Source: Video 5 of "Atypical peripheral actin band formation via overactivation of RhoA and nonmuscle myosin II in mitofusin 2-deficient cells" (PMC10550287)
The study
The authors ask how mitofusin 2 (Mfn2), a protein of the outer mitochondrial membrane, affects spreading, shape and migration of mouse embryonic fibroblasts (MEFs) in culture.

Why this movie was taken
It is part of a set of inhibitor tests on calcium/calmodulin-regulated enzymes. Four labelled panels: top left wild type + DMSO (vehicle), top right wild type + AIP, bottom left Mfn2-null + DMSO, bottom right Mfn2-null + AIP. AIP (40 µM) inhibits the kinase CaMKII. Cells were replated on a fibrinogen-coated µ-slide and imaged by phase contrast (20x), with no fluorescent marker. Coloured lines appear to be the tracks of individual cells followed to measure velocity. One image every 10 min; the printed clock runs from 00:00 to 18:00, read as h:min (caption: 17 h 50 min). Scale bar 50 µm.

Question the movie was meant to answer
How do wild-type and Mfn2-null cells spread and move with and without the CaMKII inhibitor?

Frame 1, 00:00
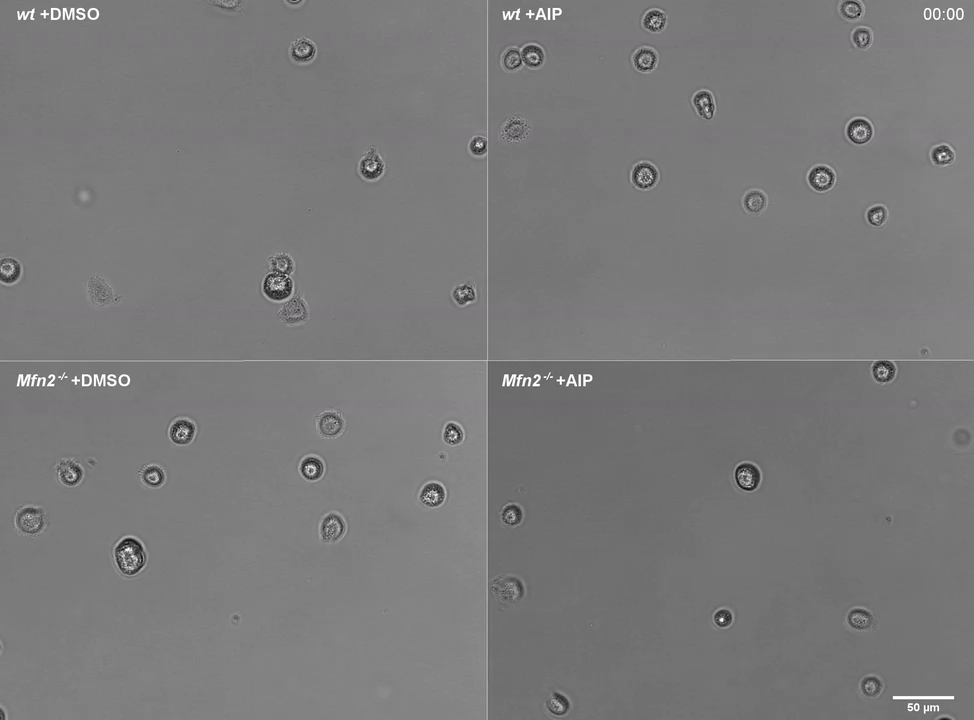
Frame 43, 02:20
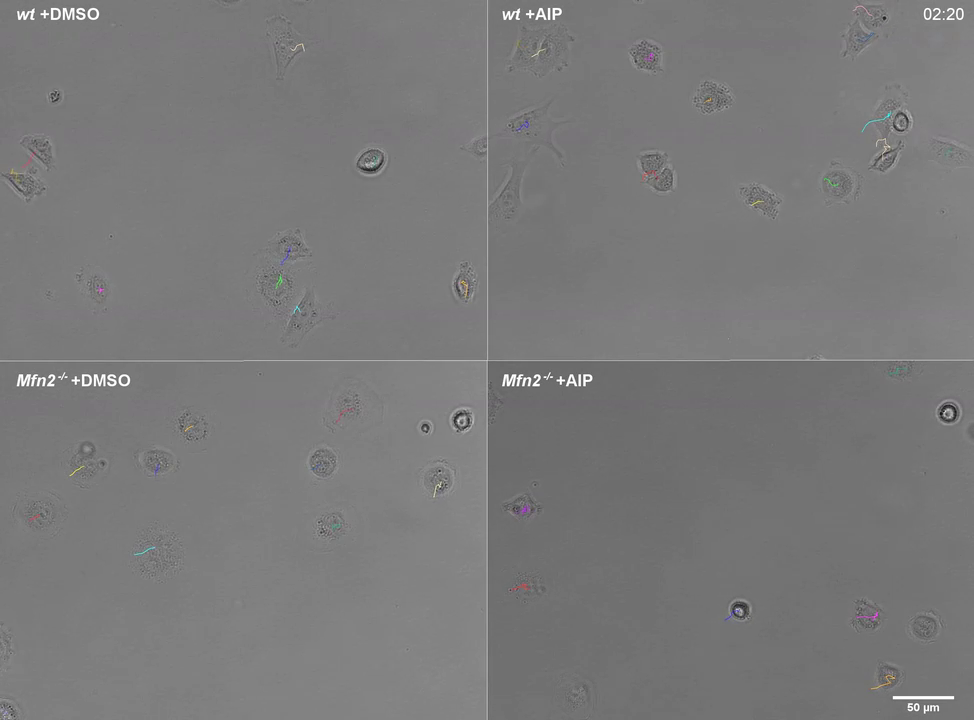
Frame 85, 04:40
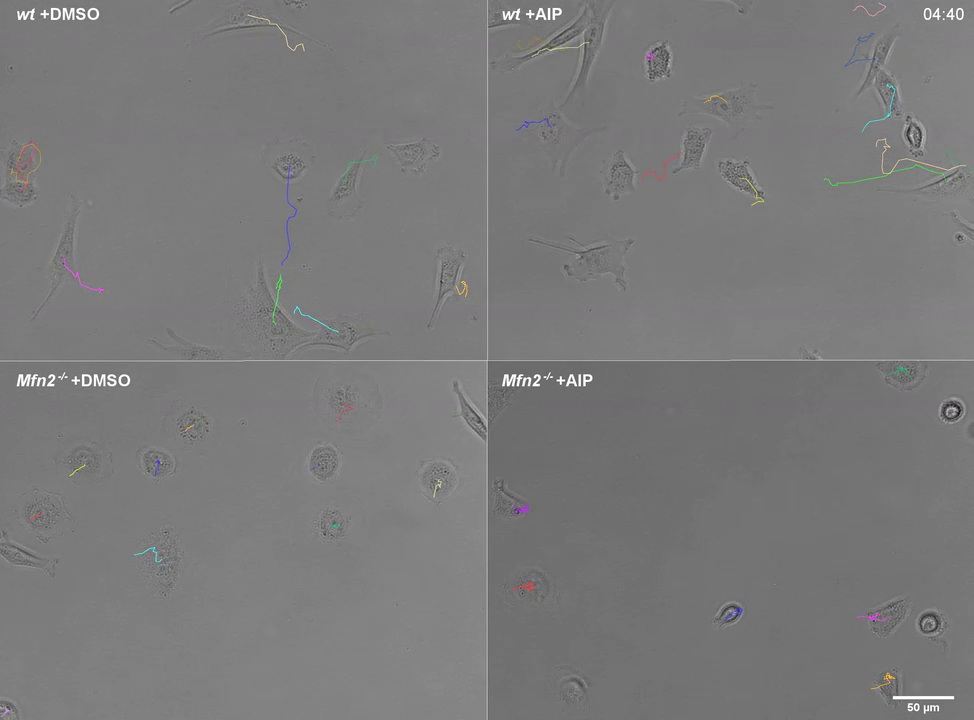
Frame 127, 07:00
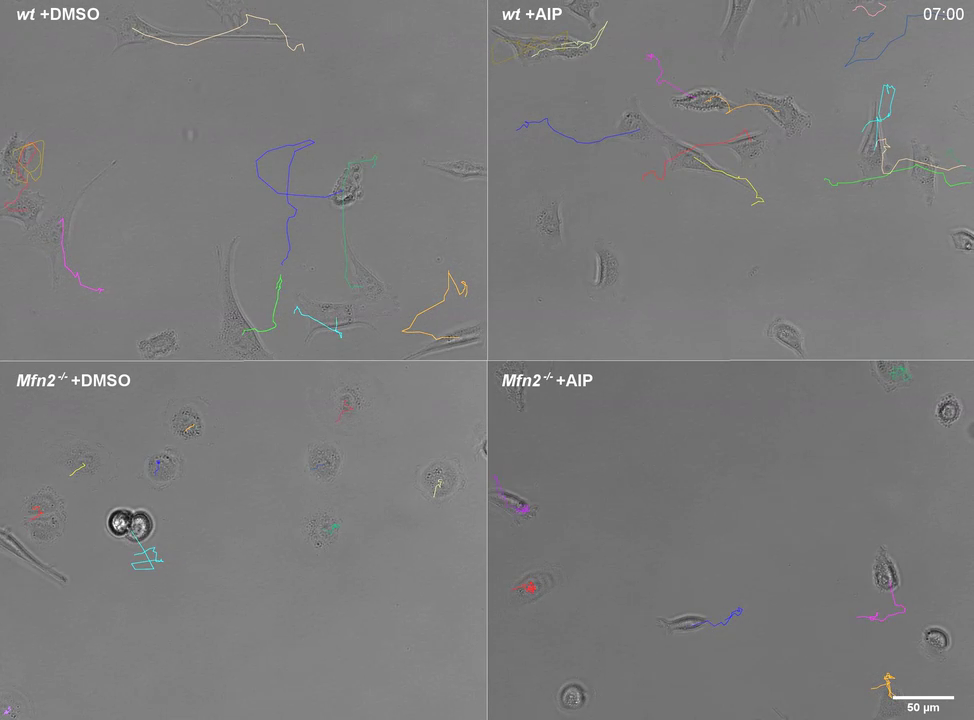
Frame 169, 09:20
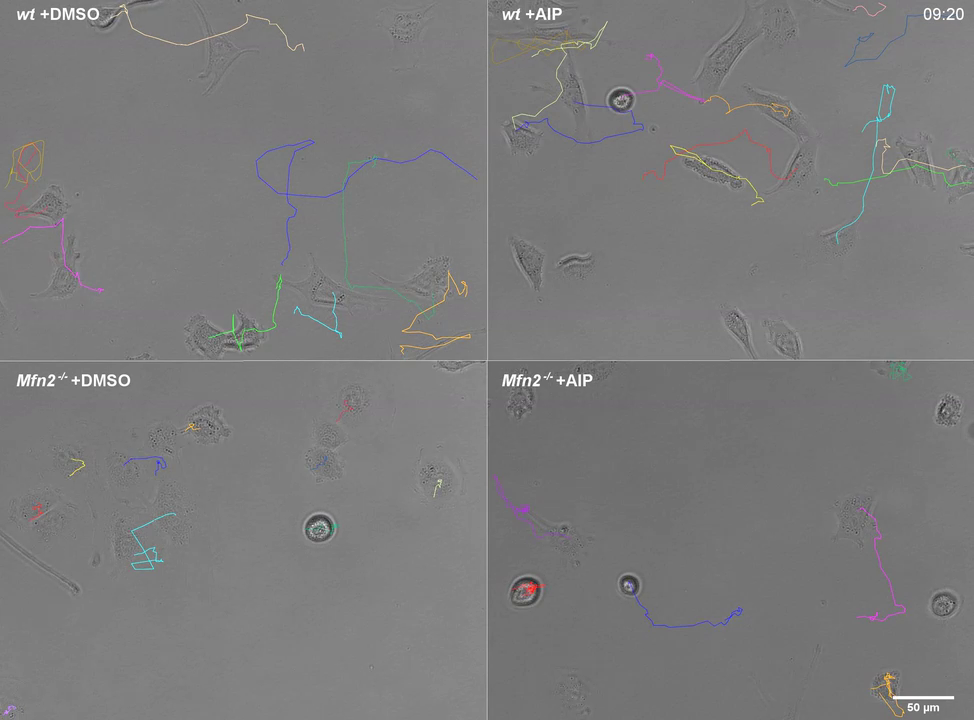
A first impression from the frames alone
In Mfn2-null cells, late spreading seems to lead to a polarized crawler and early even spreading to a stalled disc, with or without AIP. The null + DMSO cell that stays round until about 03:00 turns angular by 03:30 and is a spindle leaving the field by 04:30-05:00, with no disc stage. Null cells that flatten in the first hour mostly become discs and stay put. In null + AIP, the cell round until about 03:30 becomes the most persistent crawler, and a cell round for about 13 h becomes a tailed wedge. The early AIP disc stays in place until it divides. The fault may therefore be a stable isotropic state entered by fast spreading. AIP could then appear to rescue motility partly because more cells spread late. The cell numbers are tiny, and the link to CaMKII is inference.

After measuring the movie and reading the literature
Late-flattening mutant cells elongate here, not elsewhere
In this movie all five mutant cells that flattened late became elongated, but only one of four did so in the other control movies, and some early round discs later elongated too, so time of flattening is not a rule for which cells crawl.

Fibroblasts settling on a surface normally flatten, lose their round outline and crawl; cells without mitofusin 2 tend to stay as round discs. The first reader proposed that early flattening traps a null cell as a disc, late flattening frees it to crawl, and the CaMKII inhibitor AIP may only seem to rescue movement because more cells flatten late.

The evidence is mixed. Tests that could settle it (onset manipulated, size measured, blind scoring of many cells, AIP added to formed discs) cannot be run on these movies. The rule does not carry over: in other movies 1 of 4 late null control cells elongated, and among eight AIP cells onset and displacement are not significantly linked (rho 0.47, P 0.24).

Within this movie the shape contrast is real. With a cutoff of 2 h, chosen afterwards and scored by eye, 5 of 5 late cells polarised against 2-3 of 14 early cells (P 0.002 with 2 of 14). Two are DMSO cells, one found here on the left edge. The central AIP cell travels 96 um in 6 h. The AIP edge cell was misread: it is already flat and round by about 09:00-10:30, grows a tail by 11:20 and stays put. So four of the five travelled.

The claim of a trapped disc fails. In the AIP panel the magenta cell, flat by about 01:20, is angular an hour later and crawls, and the orange cell leaves a round shape after about 04:20, with no division seen before. In Video 4 a control disc became a wedge at 05:30, then compact again at 06:50: the state can be left, if briefly. In the same movie a cell round to about 03:20 became a disc and stayed.

A pooled correlation in 21 control cells leaned the other way (rho -0.38, P 0.09), but it has only three late cells, omits both DMSO spindles and is affected by tracking limits, so it says little.

The most likely reading is cell-to-cell variation sampled in one field (about 0.65); a weak bias remains possible (0.2). Cause, and any role for CaMKII, is untested. Two spreading modes and wide variety are already described in normal fibroblasts. The source paper plots group circularity and per-cell mean speed, but no single-cell timing test was seen in the parts read.

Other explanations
1. A weak bias: late null cells more often skip the disc stage, without commitment. For: 5 of 5 against 2-3 of 14 here. Against: 1 of 4 elsewhere. About 0.2.

2. The finding as written: early spreading locks cells in a stable disc. For: seven of nine DMSO discs hardly move. Against: discs left in three cells without division seen. About 0.05.

3. AIP rescues because more cells spread late. For: 3 of 8 AIP cells are late, 2 of 11 DMSO cells. Against: 2 of 5 early AIP cells also polarise; the two late fractions are not distinguishable at these numbers. About 0.05.

4. A small or wild-type-like subset is both late and polar. For: the AIP central cell is smallest by eye, DMSO spindles look wild-type-like. Against: size and genotype not measured. Could underlie 1; about 0.3 as a contributor.

5. Artefact: drift, contrast loss, dead band and merging tracks. These affect the correlations, not shapes seen by eye.

6. The two DMSO spindles have no drawn track, perhaps because of the field edge. Whether cell choice affects the published velocity was not tested.

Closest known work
PMC6310885 (opened by passages) is nearest: Vero, MEF and 3T3 cells; isotropic (40%) and anisotropic (60%) spreading, large variety between cells, all polarised by about 3 h. Same: two spreading modes and heterogeneity. Differs: no Mfn2 loss, and no onset-against-displacement test in the passages read. What is left as new is only that some Mfn2-null cells also spread in the polarised mode, hours late.
PMC10550287 (source, opened): null cells stay round and AIP partly restores speed; no single-cell timing test seen.
PMC5206284 (abstract opening only): model of bistable stationary and moving states in lamellipodial fragments.

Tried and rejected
- Onset by contrast at 14, 17 and 21: the correlation's size depends on the threshold; at 14 and 17 the central AIP cell never counts as spread, so its onset was set by eye.
- Own-onset windows dropped for drift.
- The n=21 correlation was first read as evidence against the finding; it has 3 late cells only, so it is now given little weight.
- Video 4 left-cell automated positions after about 9 h rejected for likely merging; shapes used instead.
- Video 1 left out of the correlation for different contrast; most Video 3 cells left out because they divide or merge early.
- Two edge cells with no clear outcome (DMSO lower left, AIP top) left out of the 19.
- Circularity was not segmented; shape is by eye.

